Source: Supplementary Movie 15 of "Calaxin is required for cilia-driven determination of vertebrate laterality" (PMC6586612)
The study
The authors make mice and zebrafish lacking calaxin and examine sperm flagella, tracheal and brain ependymal cilia, and the cilia of the organs involved in left-right body asymmetry.

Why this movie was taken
It belongs to a pair (Movies 15 and 16) recording fluid flow at the embryonic node in wild-type and Efcab1-/- mouse embryos. From the order in the text, this one should be the wild type (Efcab1+/+), but neither the caption nor the frames state the genotype. An excised E7.5 node was mounted in medium with the ciliated face up. Bright spots are 1 µm fluorescent beads added to trace the fluid; cilia are not labelled. Single greyscale fluorescence view, 60x objective. The methods give recording at 200 frames per second, but the interval between movie frames and playback speed are not stated, and no clock is printed. The scale bar has no printed length (the related figure panels use 10 µm). Anterior-posterior and left-right orientation are not marked.

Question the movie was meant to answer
Do beads in the fluid over the node move, and if so in what direction and how fast?

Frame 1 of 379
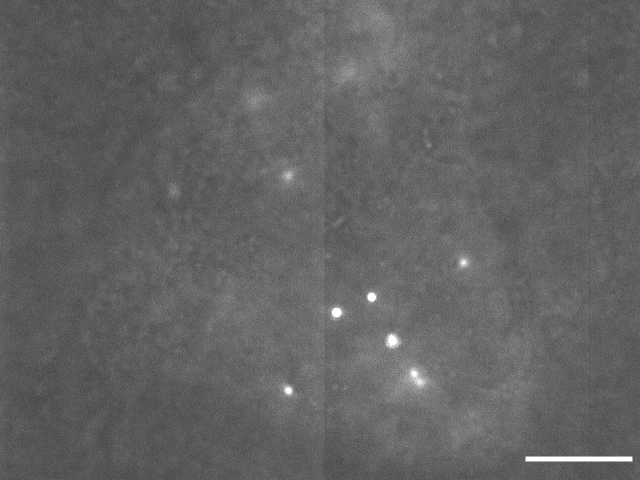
The mouse node is a shallow pit on the ventral side of the embryo, and its pit cells normally generate the first left-right cue. From other work, each pit cell bears a single motile cilium, tilted toward the posterior and rotating clockwise as seen from the ventral side. The cilium sweeps leftward when far from the surface and returns rightward close to it, where drag from the cell surface weakens the return stroke, so the net flow runs leftward. Crown cells around the pit sense that flow through calcium signalling and lower Dand5 on the left, which favours Nodal there. Outer-arm dyneins power the rotation, and calaxin associates with these motors, so the experiment asks whether the cilia of this embryo, presumably wild type, still move fluid.

The beads are passive reporters, while the cilia themselves are unseen. About half a dozen are distinct over the tissue: some are sharp, others blurred, so they lie at different depths, and two touch as a pair. Lengths in these notes assume a 10 µm bar, but may need doubling: red blood cells on the node of the paired movie span only a quarter of an identical bar, and this node would be about 39 µm wide, against 50-100 µm in other work (PMC6124027). A single frame cannot separate drifting beads from stuck ones, so flow remains untested, and without marked axes left cannot be assigned.

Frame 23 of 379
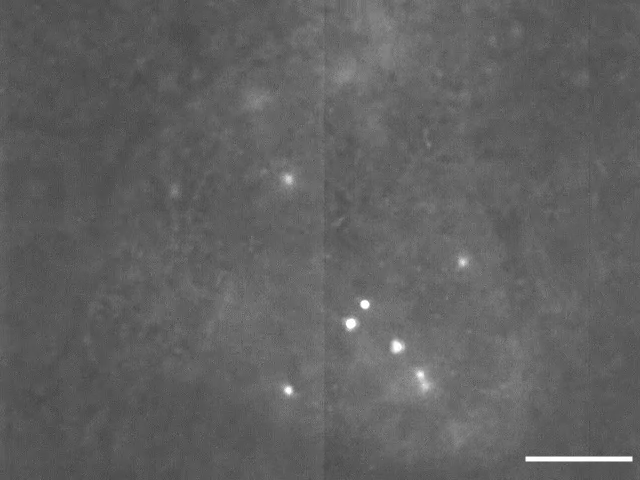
The fluid over the node is not carrying all its beads along together. The two sharpest beads come closer: one moves about 1.7 µm and its neighbour about 0.9 µm, if the bar is 10 µm. Both share a component along one axis of the node but move oppositely across it. A larger bead and the touching pair creep roughly the same way as the faster bead, by less than 1 µm. Two other beads hold still, so the specimen is not drifting, and these are probably stuck to tissue.

The faster bead's crosswise progress is fairly steady, but its path jitters. This could reflect local swirls near rotating cilia, or slow shear with beads at different heights. Brownian motion alone is less likely: beads over the node of the paired movie typically wander only about 0.3 µm in as many frames, provided both movies share a frame interval. A uniform, node-wide leftward stream is not evident yet, which neither confirms nor refutes normal ciliary beating.

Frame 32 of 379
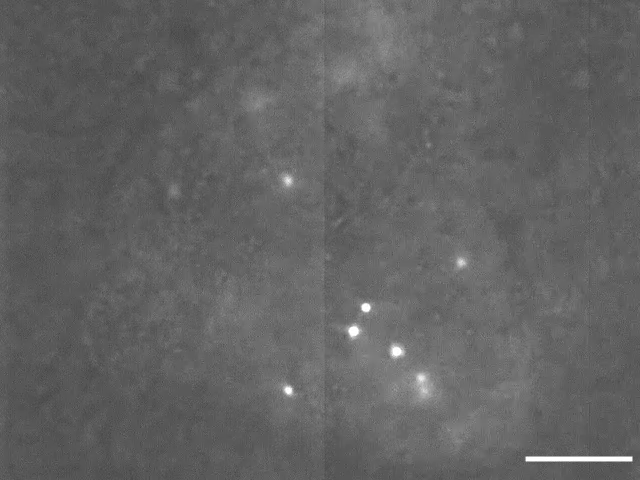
The fluid over one part of the node now seems to carry a group of neighbouring beads together. The two sharp beads, the larger bead and the touching pair all shift the same way along the axis shared earlier, by about 0.8 µm for the fastest and 0.3-0.5 µm for the others, if the bar is 10 µm. One bead beside the group stays fixed, which argues against whole-specimen drift.

Independent Brownian steps would rarely agree this well, so a weak local current becomes more likely, although the fastest bead also swings sideways. The unequal speeds could mean the beads ride at different heights above the pit cells, with drag strongest near their surface. The two sharp beads' earlier approach has not continued: their gap widens slightly, so it was probably not steady convergence. Ciliary rotation is a plausible driver, but residual currents in the medium remain possible, and the direction cannot yet be called leftward.

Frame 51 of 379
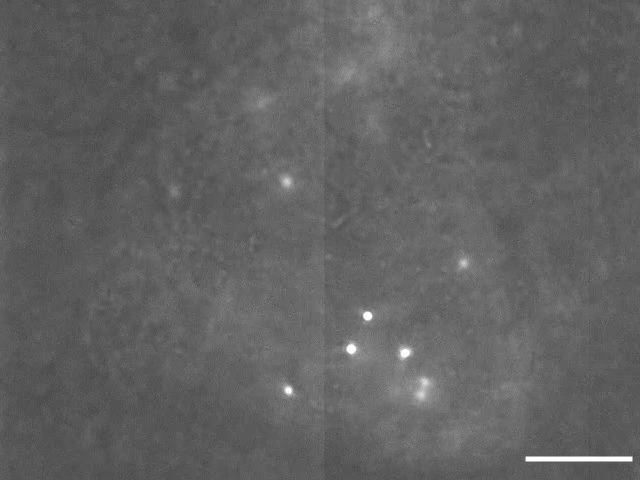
The fluid again carries three neighbours in a common direction over the node, but the local current is not uniform. One sharp bead moves about 1.7 µm, the other about 0.8 µm and the touching pair about 0.5 µm, if the bar is 10 µm. The larger bead instead moves mostly crosswise, also about 0.8 µm, while the nearby fixed bead still does not move. The two sharp beads separate from roughly 2.5 to 3.5 µm, further weakening the idea that they converge.

The beads also wobble on a rhythm. The two sharp beads swing out and back about every five or six frames as they advance, which Brownian jitter would not do and the fixed bead does not share. This is what rotating pit-cell cilia would impose on nearby fluid, so ciliary drive becomes probable. Unequal speeds and the larger bead's different heading could reflect shear or local swirls above those cilia. The pair's axis turns by about 30°, which either shear or rotational diffusion could produce. A coherent stream across the node has not appeared, and left remains unassignable.

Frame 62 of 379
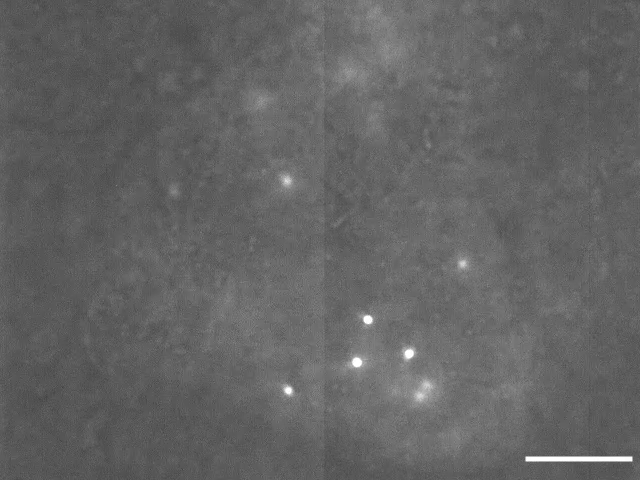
The fluid still carries the leading bead along the same axis as before, but its neighbours much less, so the local current remains uneven over a few micrometres. The leader advances about 1.4 µm and the other sharp bead about 0.4 µm, if the bar is 10 µm, widening their gap from roughly 3.4 to 4.1 µm. The larger bead again slips mostly crosswise, by about 0.4 µm, and the fixed bead stays put.

The leader's persistence over successive intervals is hard to explain by diffusion alone, and its brief setbacks fit the five-frame swing seen before, now again in both sharp beads. The movie therefore samples the cycle, probably that of pit-cell cilia stirring the fluid. The leader's larger swings and faster progress suggest that it lies closer to a rotating cilium, or at a height where the fluid moves faster. The touching pair barely advances but turns by about another 15°, compatible with either shear or rotational diffusion. Neither a node-wide stream nor its relation to left is established.

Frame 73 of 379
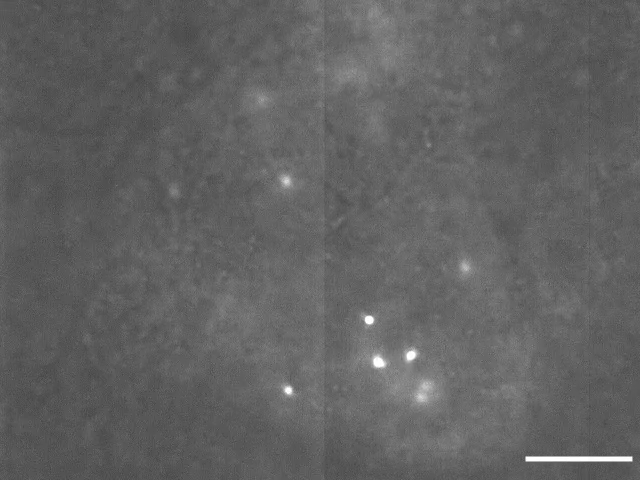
The fluid over this part of the node stirs its beads unevenly and no longer carries them steadily along the shared axis. One sharp bead moves about 2 µm, if the bar is 10 µm, mostly across that axis and toward the larger bead, closing their gap from about 4.9 to 3.1 µm. The other sharp bead shows almost no net displacement, and the larger bead and touching pair shift by about 0.2 µm.

The moving bead advances in bursts, with single-frame steps of about 0.75 µm, a brief detour of about 0.7 µm and a pause. Beads over the node of the paired movie almost never step more than 0.2 µm in a frame, so a push from a nearby rotating cilium is a better explanation than diffusion. The other sharp bead keeps swinging in place about every five or six frames, so it is stirred without being transported, as expected near a cilium whose forward and return strokes nearly cancel there. A fainter bead farther off shifts about 0.4 µm late and blurs, so it probably changes depth. Coherent nodal flow is still not shown.

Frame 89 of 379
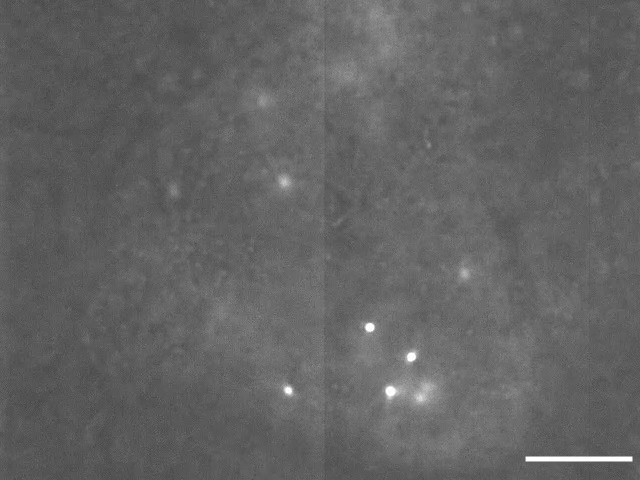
The fluid over this part of the node is again carrying beads along the shared axis, so the stall was brief. The leading bead advances about 3 µm, if the bar is 10 µm, its largest move yet; it passes the larger bead and closes on the touching pair from about 5 to 3 µm. The other sharp bead moves the same way by about 0.7 µm and a fainter bead several micrometres away by about 0.5 µm, while the fixed bead stays put.

Agreement across this distance favours a weak current over independent Brownian steps. Its strength still differs among neighbours: the larger bead moves only about 0.2 µm, and the pair mainly turns. Shear above the pit cells, or partial adhesion of slow beads, probably explains this. The leader covers much of its distance in a few jumps, one of about 1.1 µm in a single frame, while the other sharp bead creeps forward on its five-to-six-frame swing. The leader is therefore probably pushed by strokes close to it. Ciliary drive is likely; leftward direction remains unproven.

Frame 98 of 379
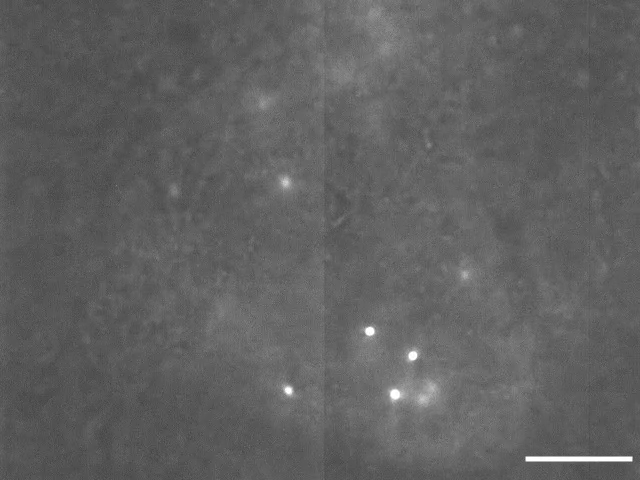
The fluid over this part of the node now moves its beads only weakly, so the strong burst of the last interval has not been sustained. The leading bead advances about 0.5 µm and the other sharp bead about 0.4 µm, if the bar is 10 µm. They share a component along the same axis, but the leader also slips crosswise, toward the touching pair. The pair shifts a few tenths of a micrometre. The larger bead moves about 0.2 µm, within its jitter, and the fixed bead stays put.

The other sharp bead advances by swinging forward and partly back, the same rhythm as before, so the stirring goes on although net transport is small. Pit-cell cilia would do this where their forward and return strokes almost cancel. Slowing of the leader may mean it has moved away from the cilium that pushed it, or has entered slower fluid closer to the pit cells, though this is a guess. Left remains unresolved.

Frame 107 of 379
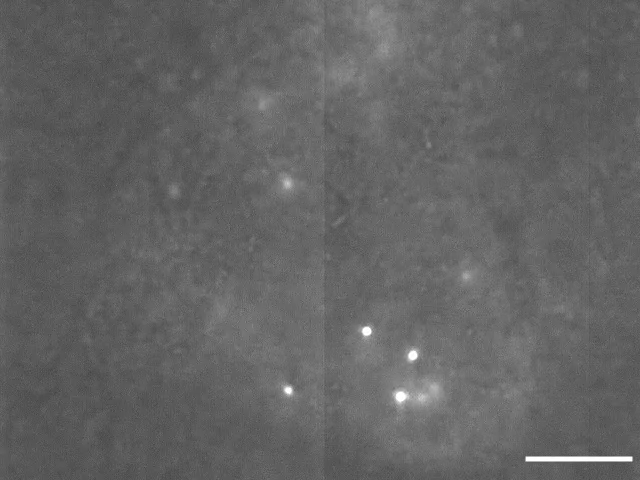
The fluid over this part of the node shows almost no shared drift in this interval, so the current inferred from the earlier burst is at most weak or intermittent here. The leading bead advances about 0.6 µm, if the bar is 10 µm, mostly crosswise toward the touching pair in small, steady steps, with a slight axial step only at the end. The other sharp bead slips about 0.3 µm crosswise in the opposite direction after an axial detour and return, and the larger and fixed beads stay put.

Opposing crosswise motion argues against one uniform stream. A local swirl above rotating pit-cell cilia or shear between heights could produce it, and the other bead's out-and-back detour continues its earlier swing; its small net slip alone could be Brownian. The pair turns again, by some tens of degrees. Because it is blurred while the leader is sharp, the two are probably at different depths, so their narrowing gap need not mean impending contact.

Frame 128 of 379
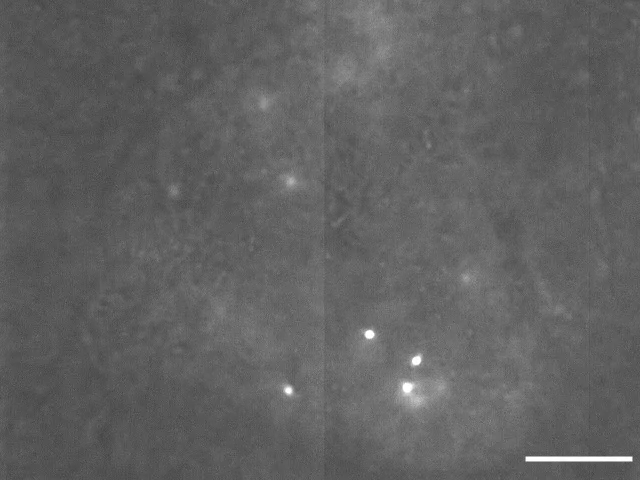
The fluid over this part of the node still fails to move its beads as one stream: the leading bead now reverses along the shared axis. It first advances about 0.3 µm, if the bar is 10 µm, then retreats about 1.2 µm, fastest at the end. Its two sharp neighbours shift about 0.4 and 0.6 µm, mainly the original way, so the gap between the leader and the nearer one shrinks from about 4 to 2.6 µm. The fixed bead stays put, excluding specimen drift.

A local swirl above pit-cell cilia could carry close neighbours oppositely, and the leader and its farther neighbour both keep swinging about every six frames, which supports ciliary stirring; the smaller net shifts alone could be Brownian. The touching pair fades and spreads, probably moving farther out of focus, so vertical motion also occurs here. Its halves appear farther apart, which may be separation or defocus, so my reading of its earlier turns as those of a rigid doublet is less secure. Sustained leftward flow remains undemonstrated.

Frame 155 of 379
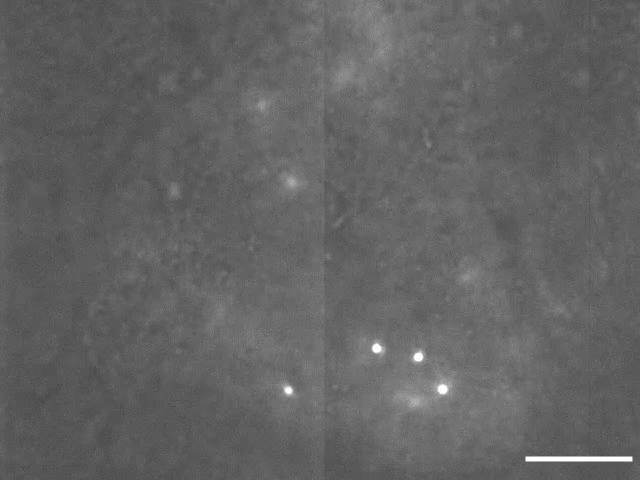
The fluid over this part of the node is now carrying the leading bead in a directed way, so its reversal in the last interval was brief. The leader travels about 3.3 µm, if the bar is 10 µm, somewhat faster in the first half. It progresses throughout, its heading turning gradually clockwise in the image, which a random walk would rarely produce. The farther sharp neighbour also progresses steadily, by about 1.5 µm, but heads roughly 60° away; the nearer one barely moves (about 0.4 µm), and the fixed bead stays put.

The leader also makes small clockwise loops about every six frames. Clockwise is the sense in which nodal cilia turn when seen from the ventral side, so the bead is probably driven by pit-cell cilia beneath it and the view is probably ventral. The gradual turn of its path suggests a local swirl there, though two moving beads cannot map it. The leader stays sharp while passing the blurred pair and does not stick, supporting different depths. Current is therefore more convincing here than in the last few notes, but a node-wide leftward stream is still not shown.

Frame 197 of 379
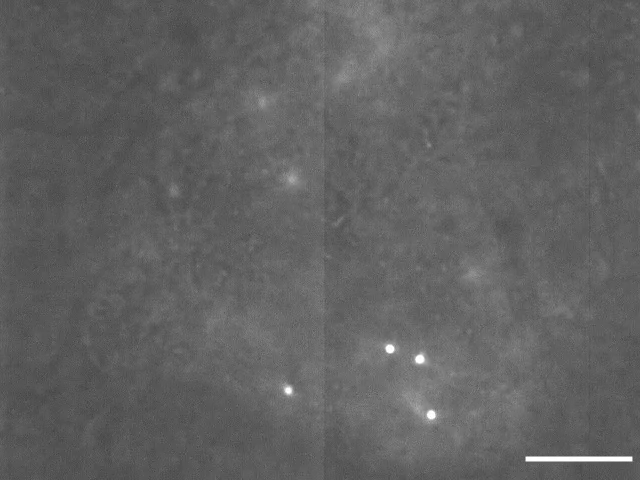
The fluid over this part of the node still carries two beads in a directed way, but their courses increasingly disagree. The leader travels about 2.6 µm, if the bar is 10 µm, with a quick first step, a pause, renewed progress and another pause. The farther sharp neighbour advances about 1.2 µm, and their headings now differ by roughly 115°, up from 60°. The nearer neighbour shifts only about 0.2 µm and the fixed bead stays put.

The leader is completing a clockwise half-turn begun in the last interval, along an arc about 1.7 µm in radius over the place where the blurred pair lies. Such a curl suits a local swirl above the pit cells, probably from rotating cilia, better than a uniform stream. The farther bead, by contrast, heads almost straight at the nearer one, closing their gap from about 3.9 to 3.0 µm, so the swirl does not reach it. It still swings on the five-to-six-frame rhythm as it goes. Beads over the paired movie's node would wander only about 0.4 µm in as many frames, if the interval is shared, so flow moves both beads. Leftward transport remains unshown.

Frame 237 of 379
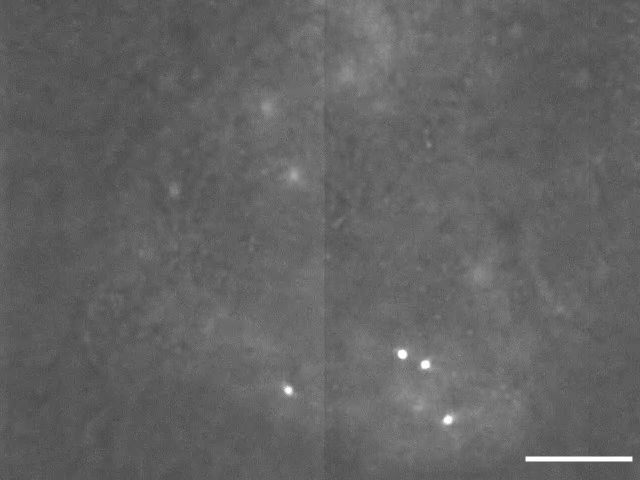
The fluid over this part of the node again carries neighbouring beads roughly together. If the bar is 10 µm, the leader moves about 1.6 µm, the farther neighbour 1.3 µm and the nearer one 0.75 µm, with headings within about 30°. A blurred bead several micrometres away shifts a similar way by about 0.7 µm, while two fixed beads exclude specimen drift. The 115° divergence was therefore transient, which weakens my idea of a stable local swirl.

Agreement between beads at different depths favours a shared current, probably driven by pit-cell cilia, over independent diffusion. Its speed is uneven: the leader gains over half its distance, and the farther neighbour nearly half, in the final few frames, while the nearer one barely moves then and their gap narrows to about 2.4 µm. Shear, hindrance by the tissue or Brownian steps could explain that difference. Two blurred beads farther along the tissue follow different headings, so a node-wide stream, and its relation to left, remain unshown.

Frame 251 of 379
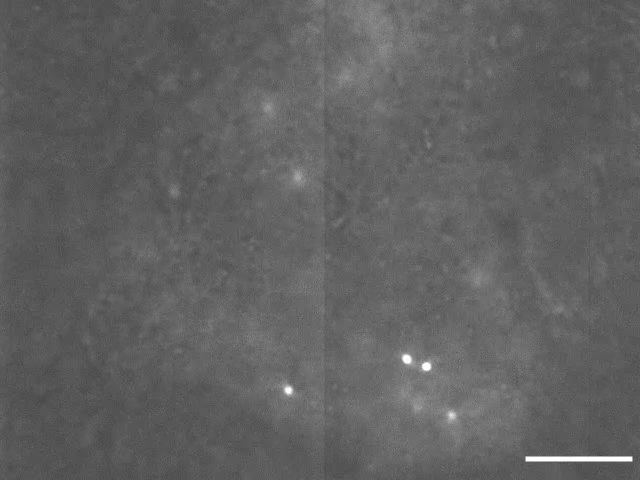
The fluid over this part of the node moves its beads only modestly, and the shared heading of the last interval has broken down. If the bar is 10 µm, the farther neighbour advances about 0.6 µm and a blurred bead much farther away about 0.5 µm in a similar direction. The nearer neighbour shifts only about 0.2 µm, so its gap to the farther one narrows from about 2.4 to 2.0 µm; two fixed beads stay put.

The leader first steps slightly along the shared heading, then turns crosswise, ending about 0.6 µm from its start and roughly 90° off the farther neighbour's course. It also dims and blurs, so it is probably leaving the focal plane. Vertical fluid motion near rotating pit-cell cilia could do this, but so could Brownian motion, which these small shifts do not exclude. A faint streak beside the leader, seen briefly, may be its light scattered by a nearby cell surface or cilium. Leftward transport remains unshown.

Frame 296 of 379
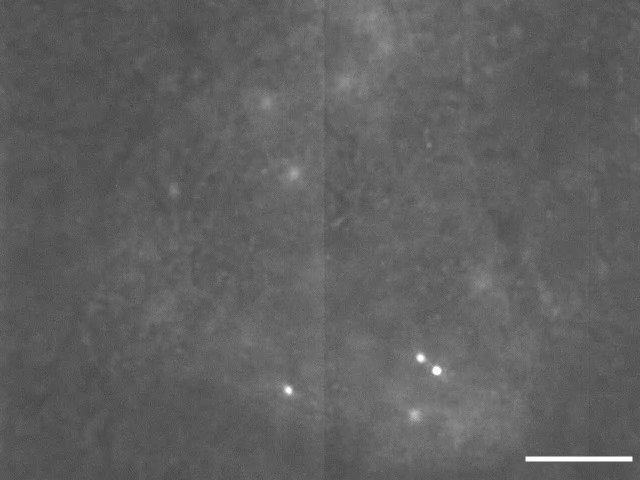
The fluid over this part of the node carries two beads the same general way while removing the leader from the focal plane. If the bar is 10 µm, the farther neighbour moves about 1.3 µm and the nearer one 1.0 µm, on headings within about 30°, while the fixed bead stays put. This suits a weak shared current, probably from pit-cell cilia. Their gap narrows from 2.0 to about 1.5 µm, then reopens as the nearer bead speeds up late, so they are not sticking together.

The leader first shifts about 2.8 µm, roughly 45° off the farther neighbour's course, then slips back as it blurs, becoming a halo and fading. Such a quick step suggests faster fluid at another height, though its fading centre is uncertain. The sharper spot left below the two beads is not the leader: it is one member of the blurred pair, which comes closer to focus and shifts about 0.8 µm another way. Vertical exchange therefore looks likely, by flow or diffusion; leftward transport remains unshown.

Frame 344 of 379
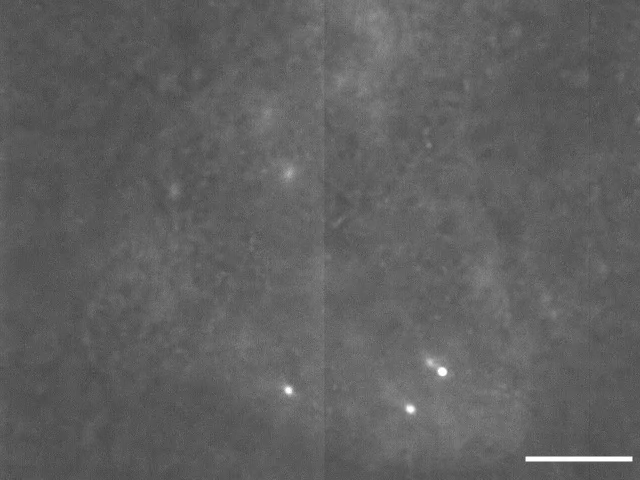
The fluid over this part of the node carries one bead steadily while others take different courses, so no single stream emerges. If the bar is 10 µm, the farther neighbour advances about 1.0 µm in small, consistent steps. The nearer one shifts about 0.5 µm in a similar general direction with a crosswise detour, and their gap closes from about 2.0 to 1.4 µm. The bead from the former pair moves about 0.7 µm almost the opposite way, as does a blurred bead well away from them (about 0.5 µm), while the fixed bead stays put.

Depth changes too: the farther neighbour blurs as it nears its still-sharp companion, so they probably pass at different heights rather than stick, while the former pair member comes into focus. Local stirring by pit-cell cilia could move beads vertically and in opposing directions, but shifts this small also suit diffusion. The shared current inferred earlier therefore remains local at best, and leftward transport is unshown.

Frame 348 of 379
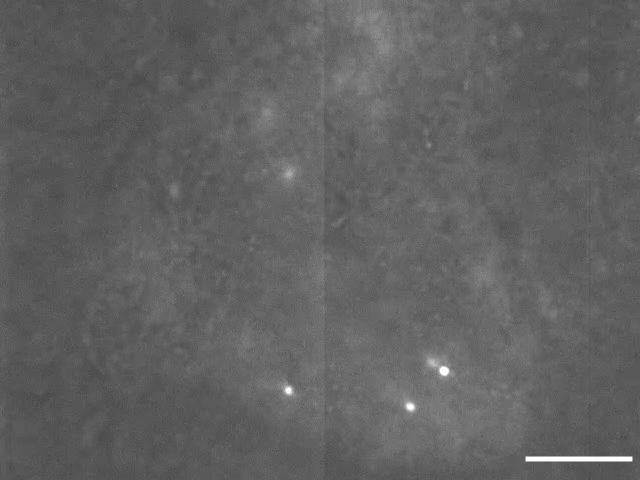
The fluid over this part of the node stirs its beads without clear transport in this short interval. The two close neighbours and the former pair member each shift only about 0.2 µm, if the bar is 10 µm, and the fixed bead stays put. The sharp neighbour and the former pair member first move slightly one way and then step back the other way together in the second half.

Four frames are most of one swing on the five-to-six-frame rhythm that the group's beads have shown, so this small reversal is probably part of a ciliary cycle, although alone it is too small to tell from chance. In other work nodal cilia turn at about 10 Hz (PMC6124027); if these do too, the interval lasts about 70 ms, longer than 200 frames per second would give. Within one turn, forward and return strokes largely cancel, so little net flow should show. The gap between the two neighbours stays near 1.4 µm and their difference in focus persists, which fits beads at different heights, although contact is not excluded.

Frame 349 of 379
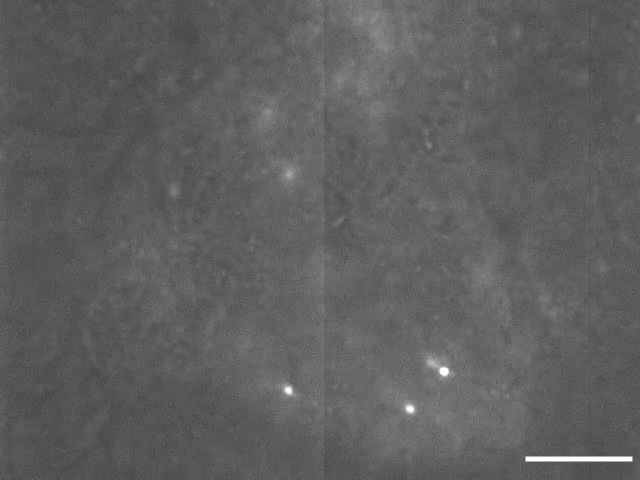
The fluid over this part of the node swings one bead back across this single frame step. Only the bead from the former pair clearly shifts, by about 0.2 µm if the bar is 10 µm, reversing its move of the last two frames. The sharp neighbour moves less than 0.1 µm in a similar sense, its blurred companion shows no clear displacement, and the fixed bead stays put.

This fits one phase of the ciliary swing: the bead returns about three frames after it set off, half of the usual five-to-six-frame cycle. The step is slightly larger than almost any that beads make over the node of the paired movie, so chance is possible but less likely. The nearly still neighbour shows that the push is local, as it would be beside a single pit-cell cilium. One such step cannot be read as a flow speed, nor can it test leftward transport.

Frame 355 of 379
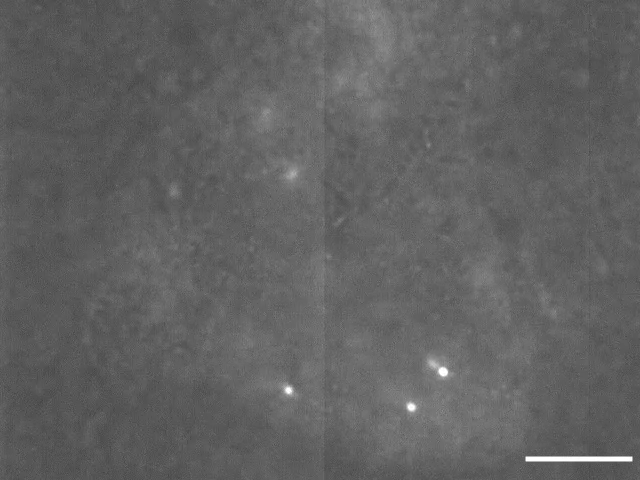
The fluid over this part of the node moves one bead out and back without net transport. The bead from the former pair moves about 0.6 µm away from the fixed bead in four small steps of similar direction, if the bar is 10 µm, then returns most of the way in two larger ones. It ends only about 0.2 µm from its start. The sharp neighbour, about 5 µm off, shifts by barely 0.1 µm, and its blurred companion and another blurred bead by about 0.2-0.3 µm, near the uncertainty for blurred spots; the fixed bead stays put.

This excursion takes six frames, one full cycle of the rhythm seen earlier in the two sharp beads, so it is probably one turn of a pit-cell cilium passing near the bead. Slow outward and quick inward legs would fit a cilium that pushes harder on one half of its circle, though one cycle cannot prove that. Almost no net movement per turn suggests that this bead lies where the strokes nearly cancel, perhaps close to the cell surface. Leftward transport remains unshown.

